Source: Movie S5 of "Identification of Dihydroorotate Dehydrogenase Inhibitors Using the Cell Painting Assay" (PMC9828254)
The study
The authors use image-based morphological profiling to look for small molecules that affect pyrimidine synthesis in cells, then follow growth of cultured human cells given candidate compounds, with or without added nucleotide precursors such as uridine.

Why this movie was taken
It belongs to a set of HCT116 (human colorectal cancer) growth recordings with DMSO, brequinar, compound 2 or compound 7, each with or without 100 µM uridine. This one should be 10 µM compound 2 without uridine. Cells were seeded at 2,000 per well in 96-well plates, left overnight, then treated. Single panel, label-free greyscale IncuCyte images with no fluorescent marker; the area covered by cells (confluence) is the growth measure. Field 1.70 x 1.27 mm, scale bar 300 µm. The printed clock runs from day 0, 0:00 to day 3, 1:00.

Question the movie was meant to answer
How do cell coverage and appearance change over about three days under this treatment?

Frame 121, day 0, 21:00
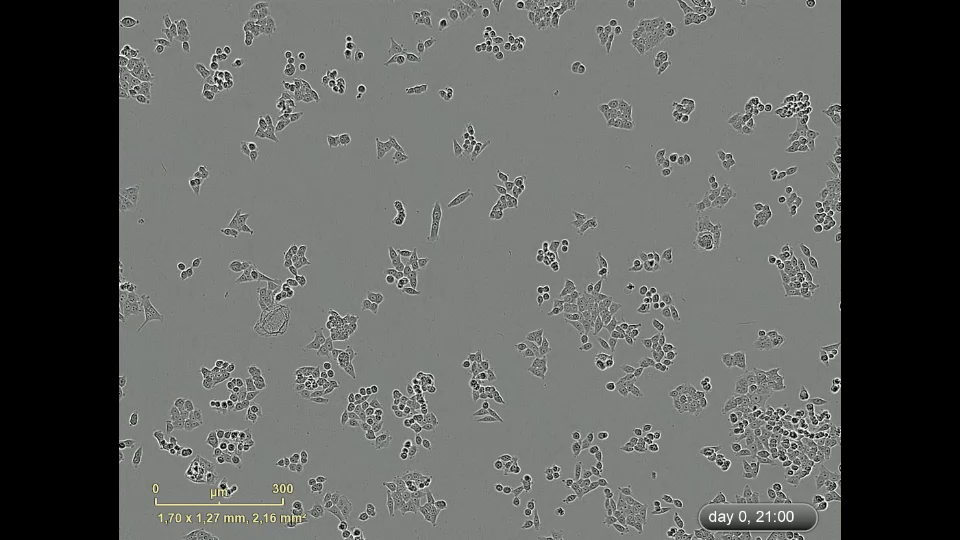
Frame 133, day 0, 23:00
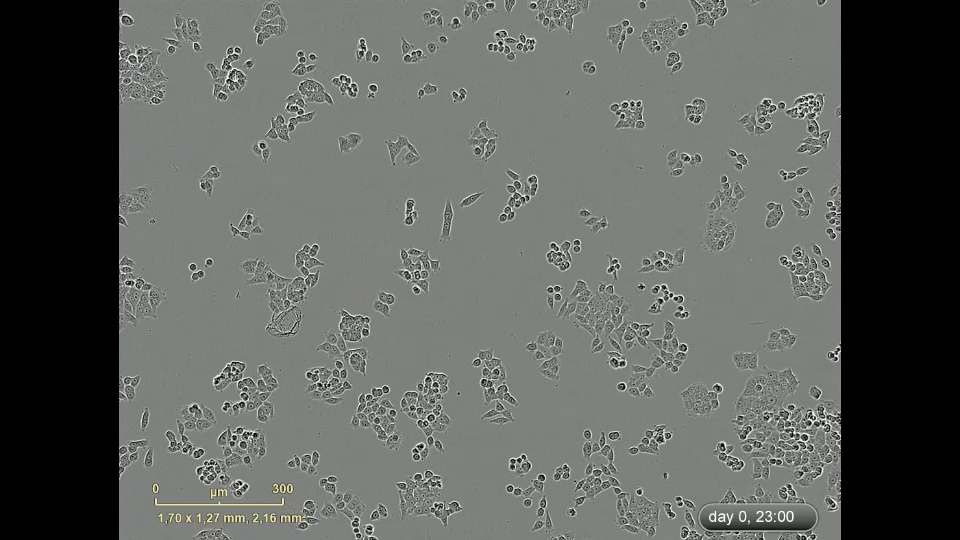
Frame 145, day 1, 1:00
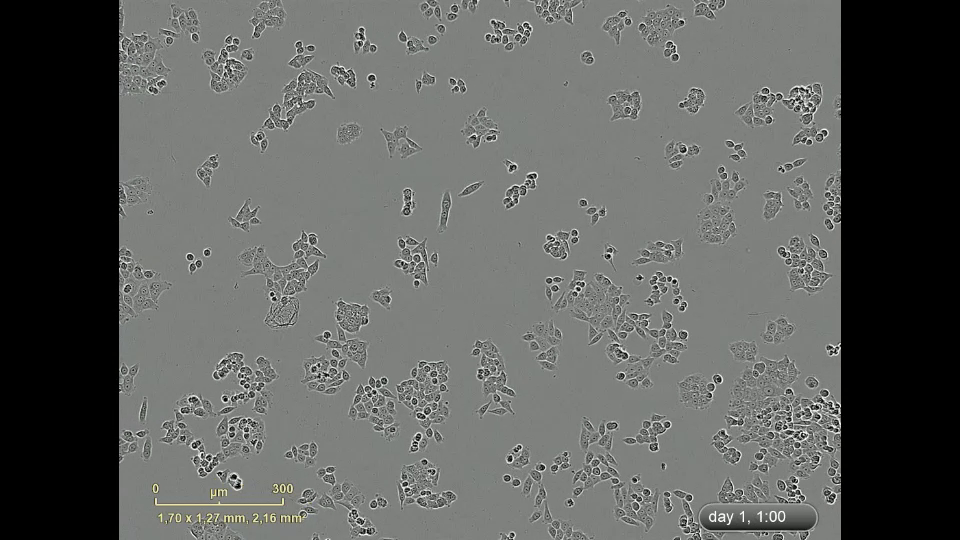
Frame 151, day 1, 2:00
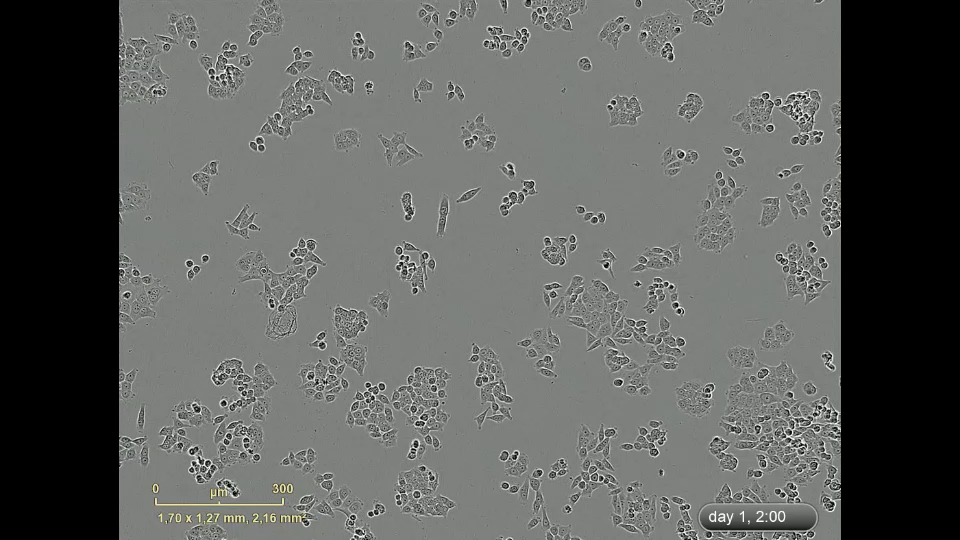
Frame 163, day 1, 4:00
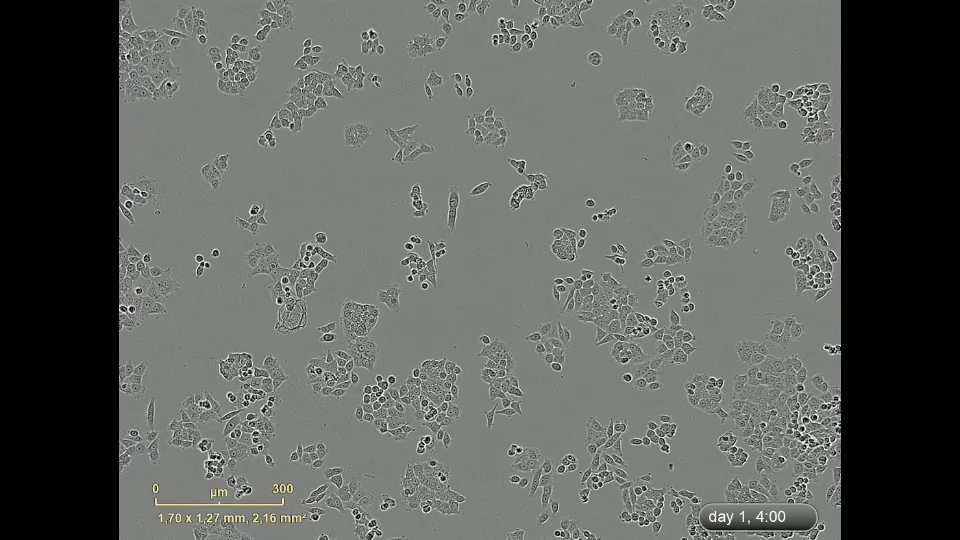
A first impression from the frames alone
Colonies that stayed piled and refractile early seem to be the ones that later collect dead-looking bodies, while an early-flat neighbour stays almost clean. Frames: an island already flat near the end of day 0 remains mostly free of dark or fragmented bodies on day 2. A colony a short distance away kept stacked, refractile cells into day 1 and carries dark and bright bodies inside and at its rim through day 2. The crowded mass, late to flatten, also gains bead clusters. Inference: these colonies share the same medium, so dose alone does not easily explain the difference. Poor substrate attachment, local crowding, or an inherited clonal state may decide whether a growth-restrained cell survives as a flat cell or dies. Only a few colonies were compared, and field drift complicates matching them over time.

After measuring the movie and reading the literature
Early piled colonies later carry more dark bodies
In one well of growth-arrested colon cancer cells (28 colonies measured), colonies still rounded and piled up at one day tended to carry more dark rounded or dead-looking bodies about a day later than colonies already flat, but a weaker trend of the same sign is seen in five other wells, three of which grow normally, so nothing here shows a drug-specific switch between life and death.

What could not be tested comes first: no marker shows death, and neither attachment, crowding nor ancestry was manipulated or followed.

Two neighbouring HCT116 colonies in the same medium do differ, as the first reader said. After drift was removed, the island flat by about 24 h holds two to four dark bodies through most of day 2, while the piled colony beside it holds 11 to 21. The crowded mass also gains bead-like clusters. The flat island was itself partly piled until about 21 h and rounded up again briefly on day 1.

Across colonies the pattern is moderate. Refractile fraction at 24 h goes with lasting bodies at about 45-57 h (28 colonies, rho 0.53, p 0.004), beyond size and density; 8 of the 9 most refractile colonies carry them, but so do 5 of the 9 flattest. With the early state hidden, debris was scored in 9 of 14 refractile and 3 of 13 flatter colonies, yet colony area was the better predictor.

The sign is the same in all five other wells, but significant in only two, and absent when colonies are scored at 14 h. The strongest is s005, a well that grows to confluence (rho 0.60), which the figure match makes DMSO. The rescued well s007 is weak (0.17), so the reader's uridine test is inconclusive. Early state adds little in main once the colony's condition at about 35-42 h is known. The simplest account is that colonies keep a rounded habit for about a day, with some death in the same places.

Several results go against that account. Bodies in growing wells are more transient (17-18% stay 5 h, versus 39% here), and the link reaches day 3 only in this movie. Bodies in the piled colony and mass fell to a minimum near 37-42 h and then rose. On the other side, whole-field density hardly rose. Higher death risk in piled colonies therefore stays possible but unproven.

The supplied label is wrong: the frames match the brequinar row of Figure S6, not compound 2 in S7. The text passages, Figures 3, 4, S6 and S7 give confluence and stills only; Figures 1, 2, S5, S8-S10 and S13 were not viewed.

The nearest paper opened shows related HCT116 cells sharing fate under cisplatin because of earlier state, not nearness (PMC6299096). What is left as new is one colony-shape correlation in one field. Interest is low.

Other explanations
1. Cells in piled or poorly attached colonies are truly more likely to die under pyrimidine depletion. About 20%. For: new fragmented clusters in the piled colony and mass; blind debris 9/14 versus 3/13; longer-lasting bodies and link than in growing wells. Against: s005 grows and gives 0.60; the two other arrested wells do not keep the link to day 3; no marker.
2. Colony size or number of cells at risk. About 15%. For: area predicts blind debris best (rho 0.63). Against: body density still correlates after size and density (partial 0.57).
3. Inherited clonal or lineage fate. About 5%. For: related HCT116 cells share fate under cisplatin, unrelated equally near cells less so (PMC6299096). Against: untestable here, as lineages are not resolved and colonies fuse.
4. Detector, focus or drift artefact. About 5%. For: 2.3 um pixels, detector counts live round cells, large stage jumps. Against: pair visible by eye in aligned crops.

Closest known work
NEAREST: PMC6299096 (opened at passages): HCT116 lineage tracking; sister and cousin cells share time of death and fate under cisplatin, not explained by proximity. Same: cell line, earlier state linked to later death. Differs: cisplatin, lineage not colony shape, real death calls. What is left as new: only the colony-shape correlation under brequinar in one well.
PMC3613369 (opened at passages): HCT116 and HCT116b differ in morphology and in death under growth factor deprivation. Differs: separate lines, no pyrimidine block.
PMC3999468 (opened at passages): myxothiazol kills RKO colon cells; uridine and orotate protect. Differs: bulk flow cytometry.
PMC7007433 (abstract in search only): DHODH inhibition causes p53- and Chk1-dependent arrest. PMC13220695 (abstract in search only): brequinar has modest single-agent killing. Neither opened.
Eight of ten searches were used; none returned early piling predicting later bodies within one well.

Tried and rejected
First body detector marked too many ordinary dark spots; the stricter one still counts living round cells. Drift with narrow x limits failed at real sideways jumps and was redone, so a check used the corrected shifts only for main, s001 and s002. Requiring bodies to stay 5 h did not isolate death. A drug-specific reading was dropped: s005 shows the trend, and the difference in day-3 persistence between main and the other wells was not tested and rests on about 30 colonies each. Many comparisons, no correction, one field per condition. Not run: caspase or dye, attachment change, lineage tracking, debris adjusted for area, blind scoring in the other arrested wells.

